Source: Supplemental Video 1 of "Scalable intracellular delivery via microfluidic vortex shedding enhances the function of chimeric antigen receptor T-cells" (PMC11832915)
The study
The authors edit primary human T cells to carry an anti-CD19 CAR at the TRAC locus, delivering Cas9 RNP by hydroporation (microfluidic vortex shedding) or by nucleofection, with an AAV repair template. They then compare the cells' behaviour.

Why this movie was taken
It illustrates the single-cell TIMING assay, in which sorted CAR T cells (effectors) and CD19-expressing NALM6 human B-cell leukaemia cells (targets) are confined together in small wells. One square nanowell is shown, fluorescence over a transmitted-light image. Effectors carry the membrane dye PKH67 (green); targets carry PKH26 (orange-red here). The medium contains Annexin V-AF647, which marks dying cells; its display colour is not stated. The first frame has one green and three orange-red cells. Whether this CAR T cell was hydroporated or nucleofected, and the donor, are not stated. One image every 5 min for 6 h at 37 °C; printed clock is hh:mm. Scale bar 20 µm.

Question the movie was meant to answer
How do an individual CAR T cell and the target cells sharing its well move, interact and fare over 6 h?

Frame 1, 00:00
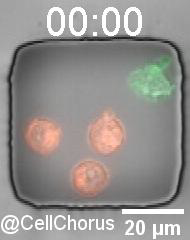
The well holds a minimal killing system: one CAR T cell and three NALM6 leukaemia cells, with no other cells to help or interfere. The T cell's CAR, expressed from the TRAC locus so that it normally replaces the native T-cell receptor, binds CD19 on the leukaemia surface. In other work, that binding triggers actin spreading, a synapse and release of perforin and granzymes, which drive the target into apoptosis; its membrane then exposes phosphatidylserine, which Annexin V binds. CD19 is not known to act as a long-range attractant, so the T cell probably has to find targets by crawling and probing. The film tests whether it does so, how long it stays attached, and whether it can kill one target after another and survive.

For now the system is at the search stage. The PKH67-labelled T cell is spread and angular, with a projection reaching into the well corner, away from the targets; this suggests an active, motile cortex, though one frame cannot show movement. It lies roughly 10 µm from the nearest target, so no synapse exists. The PKH26-labelled targets are separate, about 12 µm across and mostly round with smooth outlines; one bears a small protrusion. None shows blebbing, shrinkage or a distinct Annexin V signal, so all three appear alive.

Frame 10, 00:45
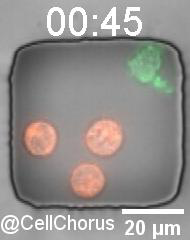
The CAR T cell is searching by fast amoeboid crawling and has brushed at least one target without staying. It leaves its corner, covering roughly 20 µm between 00:10 and 00:15, and abuts the nearest leukaemia cell. By 00:20 it has moved on to lie beside the lower target, then it passes close to the first again and returns to its corner by 00:45. A narrow tail trails its broad front, a polarity typical of T cells, with actin pushing ahead and myosin contracting the rear. The projection seen at 00:00 was therefore probably this tail (uropod), not a probing front.

Without visible rounding or spreading against a target, the T cell shows no sign of a stable synapse. CAR and integrin engagement was probably too brief to stop crawling, although short contacts between images could be missed. The targets stay round and intact, and the small protrusion has retracted. No killing is visible, but delayed death after a brief contact remains possible.

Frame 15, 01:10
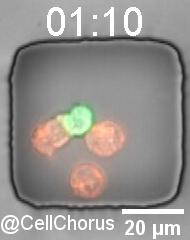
The CAR T cell has switched from searching to engaging. Still polarised, it crawls along the well wall to the opposite corner, covering about 20 µm between 00:50 and 00:55 with its uropod trailing, then turns toward the leftmost leukaemia cell. By 01:05 its narrow front overlaps that target. By 01:10 it has lost its tail and rounded into a compact body about 9 µm across, still attached and now also abutting the central target. This is the first sign of a stop signal: CAR-CD19 binding and integrin adhesion probably redirect actin from crawling to building a synapse. PKH67 brightens, probably because the same membrane is packed into a thicker cell.

The leftmost target stretches toward the T cell, becomes irregular and shifts inward. Pulling by the T cell is the likeliest cause, but early lytic damage or the target's own motility is possible. The dye overlap at the contact could be superimposed cells or membrane transfer. No clear Annexin V signal appears, so death is not established.

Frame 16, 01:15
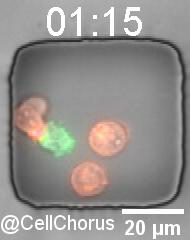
The CAR T cell has committed to one target: it stays attached to the leftmost leukaemia cell while letting go of the central one, now about 5 µm away and still round. The pair swings around and shifts several micrometres toward the wall without separating, so the bond withstands force, probably through CAR-CD19 and integrins coupled to actin. The T cell's rounding was transient, so it did not mark a settled synapse. Its edge is now ragged and spread, which suggests renewed actin protrusion, and dimmer PKH67 fits a flatter cell.

The bound target is changing most. It is elongated, with a pale, PKH26-poor bulge at the end away from the T cell and concentrated PKH26 at the contact. The bulge could be a bleb from early lytic injury, or the front of a living target crawling away while held by its rear. A pinkish patch at the contact could be bunched membrane or Annexin V, so death remains unproven.

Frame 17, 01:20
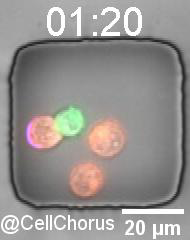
The CAR T cell has probably delivered its lethal hit: the bound leukaemia cell gains a sharp crescent of new signal along its far edge, distinct from both PKH dyes and almost certainly Annexin V. This is the first convincing sign of phosphatidylserine exposure, about 15 min after the first clear overlap. That speed fits perforin and granzymes, with calcium entry or caspases activating scramblases, though none of these is labelled. The exposure is still local and could be reversible, so it marks injury and probable early apoptosis, not completed death.

The target has rounded up and lost its pale bulge, but remains about 12 µm across without obvious shrinkage or fragmentation. The T cell is compact again and still attached, while the pair has swung around. The crescent lies opposite the current contact; perhaps the T cell moved around the target, leaving the originally injured membrane behind. The pinkish patch at 01:15 may then have been early Annexin V. The other targets remain round and unlabelled.

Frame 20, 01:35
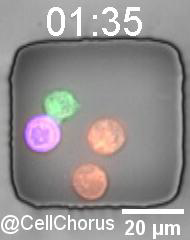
The attacked leukaemia cell has gone from local injury to whole-cell phosphatidylserine exposure, so the reversible damage left open at 01:20 now looks unlikely. Annexin V spreads from the crescent over the entire cell by 01:25, then strengthens through 01:35, as expected if scramblase activity has become global. The target becomes smoothly round and about 11–12 µm across, perhaps slightly swollen, without blebs or fragments. This hints at perforin-driven membrane failure with water entry, although early apoptosis can also look like this. Signal over the interior could mean Annexin V has entered through a leaky membrane, or simply come from membrane above and below the focal plane.

The CAR T cell remains attached but restless: it spreads at 01:25, compacts against the target at 01:30, then shifts around it, leaving only a narrow junction by 01:35. It may be starting to disengage. It shows no clear Annexin V of its own, and the other two targets remain round and unlabelled, so killing has stayed confined to the bound cell.

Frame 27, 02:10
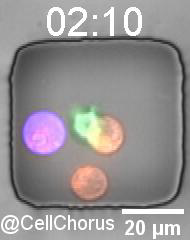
The CAR T cell finishes with its first victim and starts on a second. My suggestion at 01:35 that it was disengaging was premature: it holds on for another 30 min, changing shape throughout, so contact lasts about an hour and far outlives the apparent hit. At 02:05, still attached, it extends a thin process toward the central leukaemia cell; by 02:10 it has let go and overlaps that target. The target's death probably helped end the contact; in other work, T cells that fail to lyse their targets detach late (PMC9299089).

The first target now looks lytic. It swells steadily rather than in one jump, from about 12 µm across at 01:35 to about 14 µm at 02:10, which is roughly three-quarters more volume. Between 01:50 and 02:00 its internal ring disappears and PKH26 collects to one side. Water entry through a failing membrane fits best, by perforin damage, secondary necrosis or gasdermin E pores, known from other CAR T work (PMC10725489).

The second target remains round without clear Annexin V. The mixed PKH signal at the new contact may be simple overlap, so a synapse is unproven.

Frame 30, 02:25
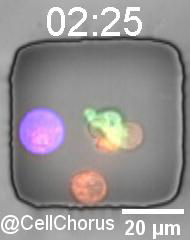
The CAR T cell has probably struck its second victim, though death is not yet shown. It stays attached to the central leukaemia cell throughout, compacting against it by 02:15. By 02:20 it sits between its two targets, with a small process touching the swollen first one, so it has not become completely detached from its earlier kill. The second target remains round until then.

Within the next 5 min the T cell stretches across it, leaving a knob-like tail behind, and the target loses its shape: a pale, PKH26-poor bulge about 7–8 µm across swells from one side, a smaller pale one appears on another, and PKH26 gathers near the T cell. This repeats the first target's change at 01:15, just before Annexin V appeared, and favours blebbing from lytic injury over the crawling away I left open then. Perforin-driven calcium entry and cortical contraction could produce it; squeezing by the T cell might contribute. No clear Annexin V marks this target yet, and the third remains round.

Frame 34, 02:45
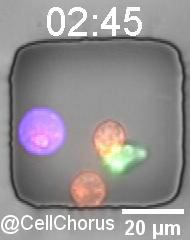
The CAR T cell keeps hold of its second target, but the expected death signal does not follow. My call at 02:25 that it had probably struck now looks too confident: the first target showed clear Annexin V within 5 min of bulging, while this one shows none 20 min later. Its pale bulge dominates the cell at 02:30, then it rounds up by 02:35, so the deformation was largely reversible. It could reflect squeezing by the T cell, the target's own contraction, or perforin damage that was repaired; slower death also remains possible.

The T cell compacts at 02:35, caps the target at 02:40, then swings to its other side by 02:45 with a tail trailing, a mobile contact rather than a fixed synapse. PKH26 stays concentrated near the contact, suggesting gathered membrane, though overlap or trogocytosis could contribute to the mixed signal.

The first victim, still Annexin V-positive, goes on swelling slowly, to about 15 µm across; the third target is unchanged.

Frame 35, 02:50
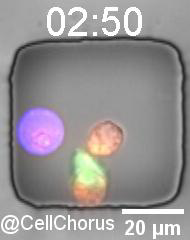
The CAR T cell switches to the third leukaemia cell, leaving the second without evident death. Within 5 min it travels about 12 µm, loses its tail and spreads broadly over the near side of the new target, while its narrower end still lies against the second. This looks like crawling onto a fresh surface, perhaps because CD19 binding favours new adhesion there, but a synapse or lytic hit is not yet shown.

The second target, largely released after about 40 min, is round again, with a slightly uneven outline and no clear Annexin V. It is about a tenth narrower than before the T cell held it, perhaps a quarter less volume if still spherical, so it may have lost water or membrane. Release driven by target death, which I invoked for the first kill, has no support here, although a sublethal hit or slow death remains possible. A patch of mixed PKH signal persists on it where the T cell no longer overlaps, so superposition alone cannot explain the mixture; transferred T-cell membrane is likely, perhaps on top of gathered PKH26-rich membrane.

The first victim remains swollen and Annexin V-positive.

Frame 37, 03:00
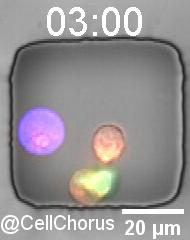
The CAR T cell consolidates its hold on the third leukaemia cell but does not visibly injure it yet. By 02:55 it has drawn in its narrow end and rounded up over the target, overlapping most of it. By 03:00 it has slid to one side, with a tapered part still lying across the target. This again looks like a mobile contact, with actin continually rebuilt, rather than a fixed synapse. The target keeps a rounded outline, without a pale bulge or clear Annexin V, so CAR engagement is likely but a lytic hit is not shown.

The second target becomes pear-shaped, narrowing toward the T cell, and its mixed-PKH patch forms the tip. Because this tip keeps facing the T cell as that cell moves, a thin membrane tether may still link them, with lingering adhesion pulling on the target; the target's own polarisation is an alternative. It remains Annexin V-negative, so survival or slow death are both possible. The first victim is unchanged.

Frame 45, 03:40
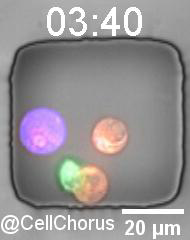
The CAR T cell keeps hold of the third leukaemia cell, now for about 50 min, without visibly killing it. It rounds up over the target by 03:05, then slides to one flank, where it changes shape constantly and at 03:20 sends a thin process back toward the second target. By 03:35 its tail points away from the contact, and within 5 min it is on the opposite side. Sustained adhesion with continual repolarisation supports a mobile contact. The target stays round and free of clear Annexin V, so any CAR signalling has not yet produced detectable death.

The second target loses its pointed tip by 03:05 and retreats about 2 µm, as expected if a pulling tether had let go, then regains the roughly 12 µm it measured before the T cell held it, so its earlier shrinkage was reversible. From 03:20, its PKH26 gathers into a crescent around a sharply outlined round compartment, perhaps a vacuole or displaced nucleus, while the mixed-PKH patch fades. This could be delayed injury or membrane internalisation during repair; without clear Annexin V, neither is established. The first victim remains swollen and Annexin V-positive.

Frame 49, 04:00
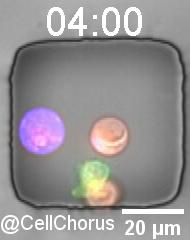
The CAR T cell crawls over the third leukaemia cell and back off it rather than settling, extending a contact of about 70 min that still has not visibly killed. It covers most of the target at 03:45, sits on its inner side at 03:50, covers it again at 03:55 with a narrow tail trailing, then slides partly off by 04:00. The target shifts several micrometres along and toward the wall and blurs, so the T cell is probably pushing it or wedging beneath it. The mixed PKH signal follows the T cell, so here it is mostly overlap, with no clear membrane transfer.

The third target stays rounded and lacks clear Annexin V, although the first showed it within about 15 min. Granule depletion, weaker CAR signalling after earlier engagement, or a more resistant target could explain this.

The second target's PKH26 crescent persists and sharpens, suggesting lasting internal rearrangement. By 04:00 a faint patch, probably Annexin V, marks its edge on the side toward the first victim, where the T cell lay at 02:10–02:40, although the cell may have turned since. This hints at local phosphatidylserine exposure about an hour after the last apparent link with the T cell, but it is near the limit of detection. The first victim is unchanged.

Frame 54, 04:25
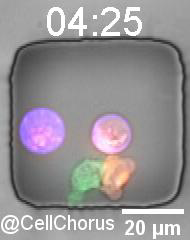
The second leukaemia cell is now dying, more than an hour after the CAR T cell largely released it. The faint Annexin V patch at its edge brightens in place to 04:10, extends around the rim by 04:15 and rings the cell by 04:20, so phosphatidylserine exposure spreads from a local start to the whole cell, as in the first target. The cell widens slightly, to about 13 µm, and its PKH26 crescent breaks up, so membrane failure may be starting. The lethal-hit call I withdrew at 02:45 thus regains support: bulging, internal rearrangement and then Annexin V fit a weaker granzyme dose or partly repaired perforin damage, which in melanoma cells fades with a half-life near an hour (PMC8410835). Fas killing is less likely, since blocking Fas ligand barely changed NALM6 killing in this kind of assay (PMC10837176); unrelated death remains possible.

The CAR T cell stays on the third target, now for about 95 min, swinging around it and pulling or pushing it inward from the wall. That target flattens at the contact by 04:20, then abruptly becomes lobed, with pale bulges and a PKH26-rich streak, while touching the second. This resembles the deformation that preceded both earlier deaths, but mechanical squeezing could do it, and Annexin V is not yet clear here.

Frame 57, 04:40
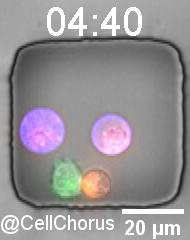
The CAR T cell now holds the third leukaemia cell for about 110 min, and that target's latest deformation proves reversible. At 04:30 it still has two parts: a pale round lobe, and a PKH26-rich mass that the T cell covers. A PKH26-rich knob still projects at the contact at 04:35, and only by 04:40 is the target one compact sphere, without clear Annexin V. A pale lobe pushed away from gathered, PKH26-rich membrane at the contact was also seen in both earlier targets before they died. The cell now measures only about 9–10 µm across, against 12 µm earlier. Apoptotic shrinkage would explain this, but it could also have lost membrane or changed its height in the well, and the second target shrank while held and then recovered.

The T cell gathers into a bright spot over the PKH26-rich mass at 04:30, stretches with a trailing end by 04:35, then spreads beside the target, having dragged it several micrometres back toward the wall, away from the second target. The strong mixed PKH signal mostly vanishes as they pull apart, so overlap explains most of it. PKH26 stays gathered near the contact.

The second target's injury advances: Annexin V fills more of one side as PKH26 withdraws into an irregular inner patch, resembling the first victim at 02:00, though so far with less swelling.

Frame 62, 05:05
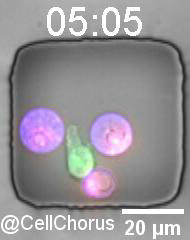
The third leukaemia cell is now dying, so this one CAR T cell has apparently killed all three targets in about 5 h. A possible Annexin V patch at 04:50 becomes a clear crescent at 04:55, then spreads through 05:05 until it rims most of the cell, about two hours after contact began. The earlier shrinkage now looks like apoptotic volume loss preceding phosphatidylserine exposure. The cell widens again only slightly, to 10–11 µm, so lytic swelling is not established.

The crescent starts on the side gripped at 04:40, after the T cell lets go by 04:45, leaving at most a faint strand, and reattaches farther around by 04:50. This supports my suggestion at 01:20 that injury can mark an earlier contact, though PKH26-rich membrane lies there too.

The T cell remains free of clear Annexin V and motile: it bristles with projections at 05:00, then stretches a pale process, probably a uropod, between the other victims. Annexin V persists in both; the second is now about 13 µm across.

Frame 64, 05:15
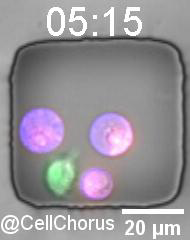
The CAR T cell lets go of its third victim within about 20 min of that cell's first clear Annexin V, ending a contact of nearly two and a half hours with a short break. By 05:10 it has withdrawn its long process and spreads a ragged edge away from the target, though still touching it; by 05:15 its body lies about 2 µm clear. Its body moved away from the process, supporting my reading of it as a uropod. A faint new tail now trails behind. Renewed protrusion, perhaps with dying-cell adhesion loss, probably broke the bond, but the second target's earlier release shows that visible death is not required.

In the third victim, Annexin V now covers most of the cell and the PKH26 patch at the old contact disperses, while its diameter stays at 10–11 µm, so lysis remains unproven. The second widens slightly, to nearly 14 µm, approaching the first's swollen size. The T cell shows no clear Annexin V and appears to have survived all three encounters so far.

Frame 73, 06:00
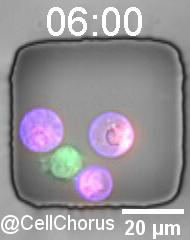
The CAR T cell ends the film alive and motile, with no live target left, but it has not finished with its third victim. My 05:15 note called the end of contact too early: the T cell touches that cell again by 05:20, stretches a narrow end onto it at 05:40, separates by 05:50 with a thin tail, and rests against it again at 06:00. CD19 and adhesion molecules probably persist on the dying cell, although crowding alone could renew contact. The T cell still lacks clear Annexin V.

The third victim now widens from about 10.5 to 11.5 µm, roughly 30% more volume, as PKH26 gathers inside an Annexin V-positive rim. This suggests water entry after apoptotic shrinkage, probably secondary necrosis. In the second, at about 14 µm, a sharply edged inner body stands out from a paler interior, perhaps a collapsed nucleus. The first stays near 14 µm, slightly below its peak size.

All three targets became Annexin V-positive, first at about 01:20, faintly from about 04:00 and unmistakably by 04:20 in the second, and at 04:55, each after T-cell contact. Serial killing fits best, although spontaneous death cannot be excluded in one well.

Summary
One CAR T cell patrols a closed well, grips CD19-positive leukaemia cells one at a time and moves on; each target later exposes phosphatidylserine, reported by Annexin V. The T cell begins with fast amoeboid crawling and brief touches (00:00–00:45), then engages its first target by 01:05. Annexin V appears there by 01:20 and covers the cell by 01:25; the cell then swells steadily until about 02:45, to roughly two and a half times its starting volume. The T cell holds the second target from 02:10 until about 02:50. That cell bulges at 02:25, recovers its shape, then gains Annexin V as a faint edge patch from about 04:00 and a full ring by 04:20. Contact with the third begins at 02:50; that target deforms, shrinks and shows a clear Annexin V crescent at 04:55. The T cell keeps changing shape and sliding around its targets throughout, and ends alive and motile. CAR-CD19 binding followed by perforin and granzyme delivery explains this best, but none of these molecules is imaged.

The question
The movie answers this clearly for movement, contact and fate in this well, and partly for cause. The T cell crawls, contacts all three targets and survives without clear Annexin V; the targets move little except when contacted. All three become Annexin V-positive within 6 h, as the frames at 01:20, 04:25 and 06:00 show, with 04:55 marking the third. The 02:50 frame shows the T cell changing targets while the second is still unlabelled. Serial killing is the best reading, but one well without a target-only control cannot exclude spontaneous death. The movie cannot compare hydroporation with nucleofection, because this cell's origin is not stated.

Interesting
First, death slows: Annexin V appears about 15 min after first clear overlap for the first target, but about 110 and 125 min after sustained contact began for the second and third. Granule depletion, repaired perforin damage or target resistance could explain this; slow Fas killing is less likely, since blocking Fas ligand barely changed NALM6 killing in a similar assay (PMC10837176). The delay is clear, its cause a guess. Many wells with granzyme reporters, perforin blockade, joint granzyme A and B inhibition and target-only controls would test it.

Second, dying targets swell: the first from about 12 to 15 µm, the second to about 14 µm, and the third modestly after shrinking. Lytic death, perhaps through gasdermin E, is fairly likely for the first and less certain for the others. A membrane-impermeant DNA dye and gasdermin E-knockout NALM6 cells would test it.

Third, Annexin V starts as a local patch in all three targets. The first lies opposite the T cell's current contact, while the second and third lie on sides the T cell had gripped earlier, although the second cell may have turned. A roaming synapse might leave local injury behind; purified perforin alone flips phosphatidylserine within minutes (PMC3171411). I am only moderately confident. Faster three-dimensional imaging of lytic granules, target calcium and Annexin V would test it.

